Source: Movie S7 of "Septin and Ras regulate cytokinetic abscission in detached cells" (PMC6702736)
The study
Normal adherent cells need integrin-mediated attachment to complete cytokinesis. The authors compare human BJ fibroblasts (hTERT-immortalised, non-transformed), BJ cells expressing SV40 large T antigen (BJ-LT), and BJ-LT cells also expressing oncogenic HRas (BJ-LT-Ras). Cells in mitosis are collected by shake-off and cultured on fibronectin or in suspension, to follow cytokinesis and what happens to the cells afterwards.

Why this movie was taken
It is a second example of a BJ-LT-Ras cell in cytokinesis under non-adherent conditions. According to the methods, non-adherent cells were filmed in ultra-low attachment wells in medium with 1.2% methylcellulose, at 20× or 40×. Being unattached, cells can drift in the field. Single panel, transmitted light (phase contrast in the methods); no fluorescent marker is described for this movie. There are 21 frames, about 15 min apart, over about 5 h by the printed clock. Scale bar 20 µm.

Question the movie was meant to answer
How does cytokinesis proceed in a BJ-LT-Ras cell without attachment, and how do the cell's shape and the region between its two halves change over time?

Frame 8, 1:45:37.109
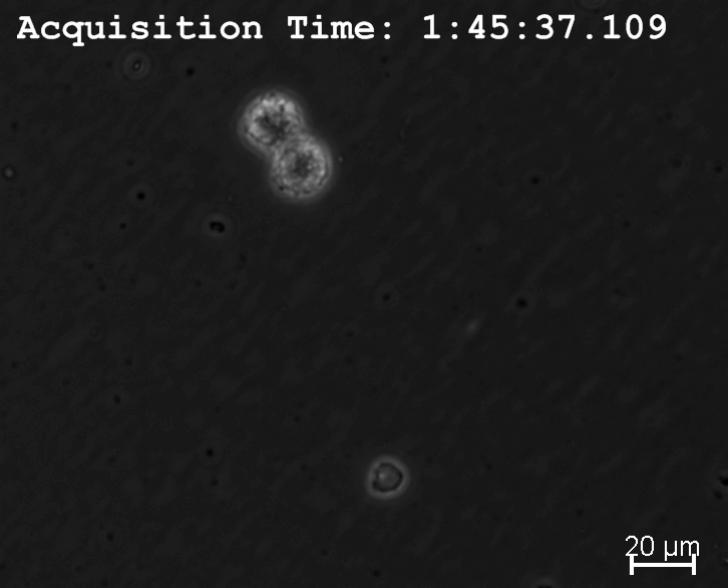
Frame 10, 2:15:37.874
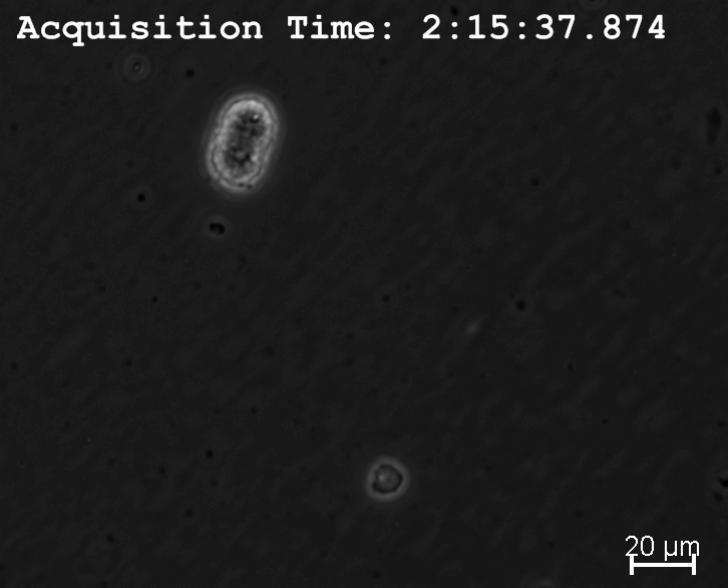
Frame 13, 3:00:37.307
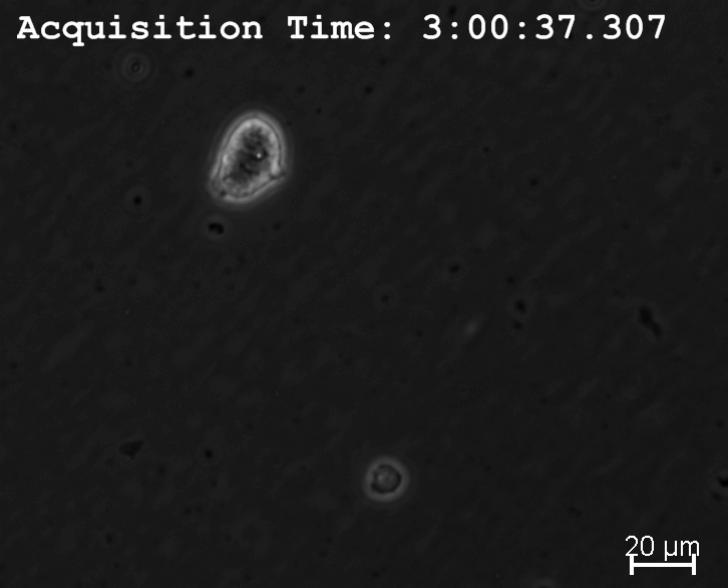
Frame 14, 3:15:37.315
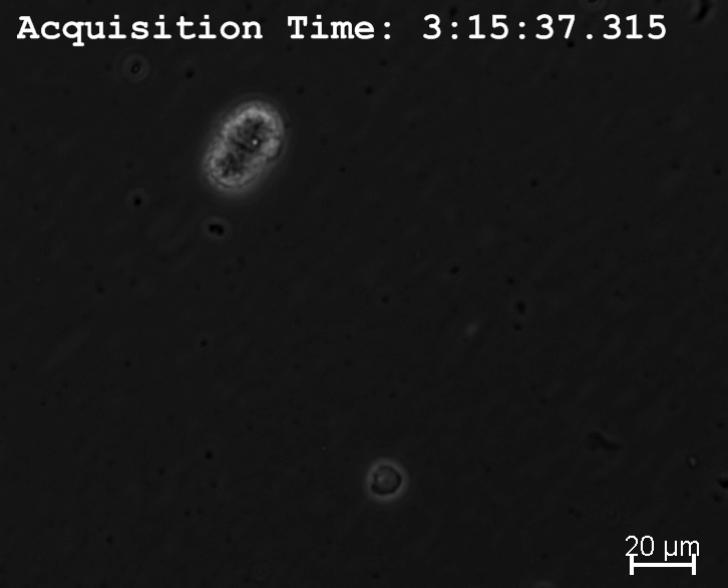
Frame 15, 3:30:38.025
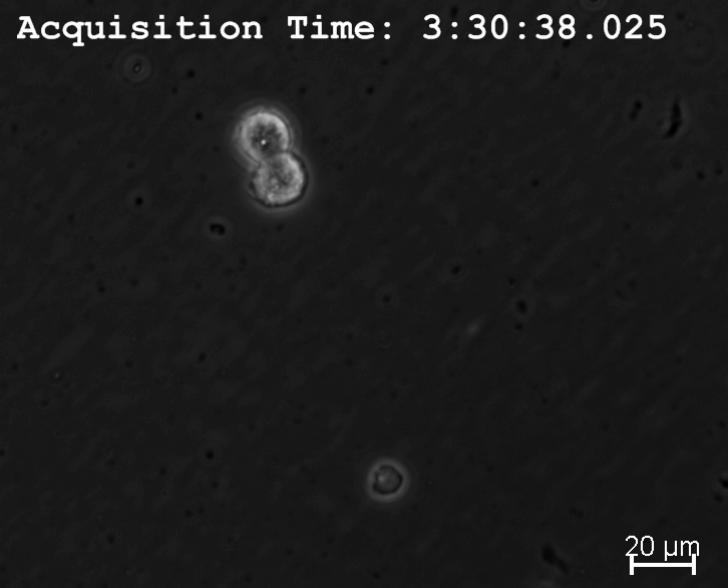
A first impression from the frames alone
A membrane-like boundary appears, is lost for about two hours, and returns. Seen: the edge of one half spans the contact at 1:15, a bright straight seam crosses it at 1:30, no clear seam is visible during the closed phase (frames 10-14), and a sharp seam is back at 4:00 (frame 17). If the 1:30 seam is two apposed membranes, ingression was complete or nearly so, and the later closed shape is a two-cell structure that mimics a failed, binucleate division. That matters for scoring cytokinesis failure in suspension from outlines alone. If the seam was only an overlapping edge, the furrow may have stayed open much longer. Re-fusion through a wide bridge is possible but less likely.

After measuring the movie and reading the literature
Dividing floating cell's midline fades, then returns
In one floating Ras-transformed cell the bright line between the two halves cannot be seen while the pair looks like one oval for about an hour, then returns; whether the membrane itself goes away was not tested.

What is missing comes first. This is one cell in one movie, without a membrane, bridge or nuclear marker, so neither complete ingression at 1:30 nor the presence or absence of a dividing membrane afterwards can be tested here. The only other movie of this line in suspension ends at 2:08, before the second oval phase in S7 begins.

What is seen is a changing appearance. A bright central line exceeds both lobe controls in 5 of 10 two-lobed frames and 0 of 8 oval frames. At 1:30 it is full width and strongest. Between 2:15 and 3:15 the pair is a smooth oval without it, and it is clear again at 4:00. An internal edge is visible at 2:00 and 3:30, so the seamless stretch is about 1 h and at most 1.5 h, not two. The first reader also left out an earlier oval phase at 0:15-0:45.

The line is a poor guide to membrane. It is missed in half the two-lobed frames, and it passes at 0:00, when a furrow notch may be enough. Yet its absence from every oval frame shows that loss follows shape, and a real loss of the barrier would look the same.

Tilting the open shapes explains neither the length nor the area of frames 10-12, while frames 3, 13 and 14 come closer. Shape therefore changes, possibly with some rotation.

I favour, at about 55%, two nearly or fully separated daughters packing together so that the plane is hidden. Stained compact BJ-LT pairs with a thin line or septin support this, but they are other cells of another line. Against it, the core looks continuous in frames 11-13, Fig. 8a shows an oval suspended BJ cell that had truly regressed, though after 42 h, and about a fifth of BJ-LT-Ras cells are bi-nucleated after re-plating. Regression through a wide bridge followed by new ingression remains at about 27%; earlier work in BJ cells found regression prevented at late stages.

No other movie repeats the cycle (0 of 5), though most are different lines or conditions.

The warning is already printed. The source paper says the bridge could not be excluded from movies and that the plane is often out of focus. PMC5823655 says divided, ingressed and regressed pairs are hard to tell apart and recommends septin. What remains new is a single live example that passes between the two appearances. It should not be used to time abscission or to claim re-fusion.

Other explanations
1. Furrow still open or on a wide bridge, truly regressed and re-ingressed (about 27%). For: same two-lobed to oval sequence at 0:00-0:45; 0 of 8 oval frames with a central line; continuous-looking core. Against: full-width line at 1:30; in BJ cells regression after cytochalasin D was prevented at late stages; 80% of BJ-LT-Ras cells lack bridge septin at 3 h.
2. Tilt of an unchanged two-lobed pair (about 10%). For: frames 3, 13, 14 near the model; 15 and 19 look tilted; the pair turns. Against: frames 2, 4, 10-12 too long and large; one-sided notch in 2 and 11. Sharpness asymmetry (up to 0.16) is not decisive.
3. The 1:30 line is only an overlapping lobe edge, so it says nothing about ingression (about 6%). For: arcs in 9, 15, 19 look like overlap. Against: frame 7 line is straight, central and full width.
4. Re-fusion after completed abscission (about 2%): nothing seen supports it.

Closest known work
Nearest, opened: PMC5823655, same laboratory, BJ cells. After 3 h in suspension, two close nuclei suggested regression but septin-7 remained along the ingressed membrane; it states that divided pairs, ingressed bi-nucleated and regressed bi-nucleated cells are often hard to tell apart, and that non-adherent cells need other methods. Same: the scoring problem. Left as new: one live BJ-LT-Ras example passing between both appearances.
PMC6702736 (source, opened): focus caveat, septin and re-plating.
PMC12191188 (passages opened): suspended mesenchymal stem cells, settled by re-plating; no seam cycle in those passages.
PMC3741384 (opening of abstract only): multilobular cytokinesis-blocked cells.
Six searches gave no matching case among the titles and openings listed.

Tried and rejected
Tilt as the whole cause: rejected for frames 2, 4, 10-12, not for 3, 13, 14. Lobe sharpness/brightness asymmetry as a tilt readout: not decisive. Line score as a reliable membrane detector: rejected, misses 5 of 10 two-lobed frames and passes frame 1 at 0:00. S6 automatic outlines: erratic, discarded; S3 and S5 values are rough, and in pixels despite the printed label. S3 also gives one isolated low ratio (0.73, frame 16) which I take as probable segmentation error, unchecked. S4 as a seam control: too many lobes.

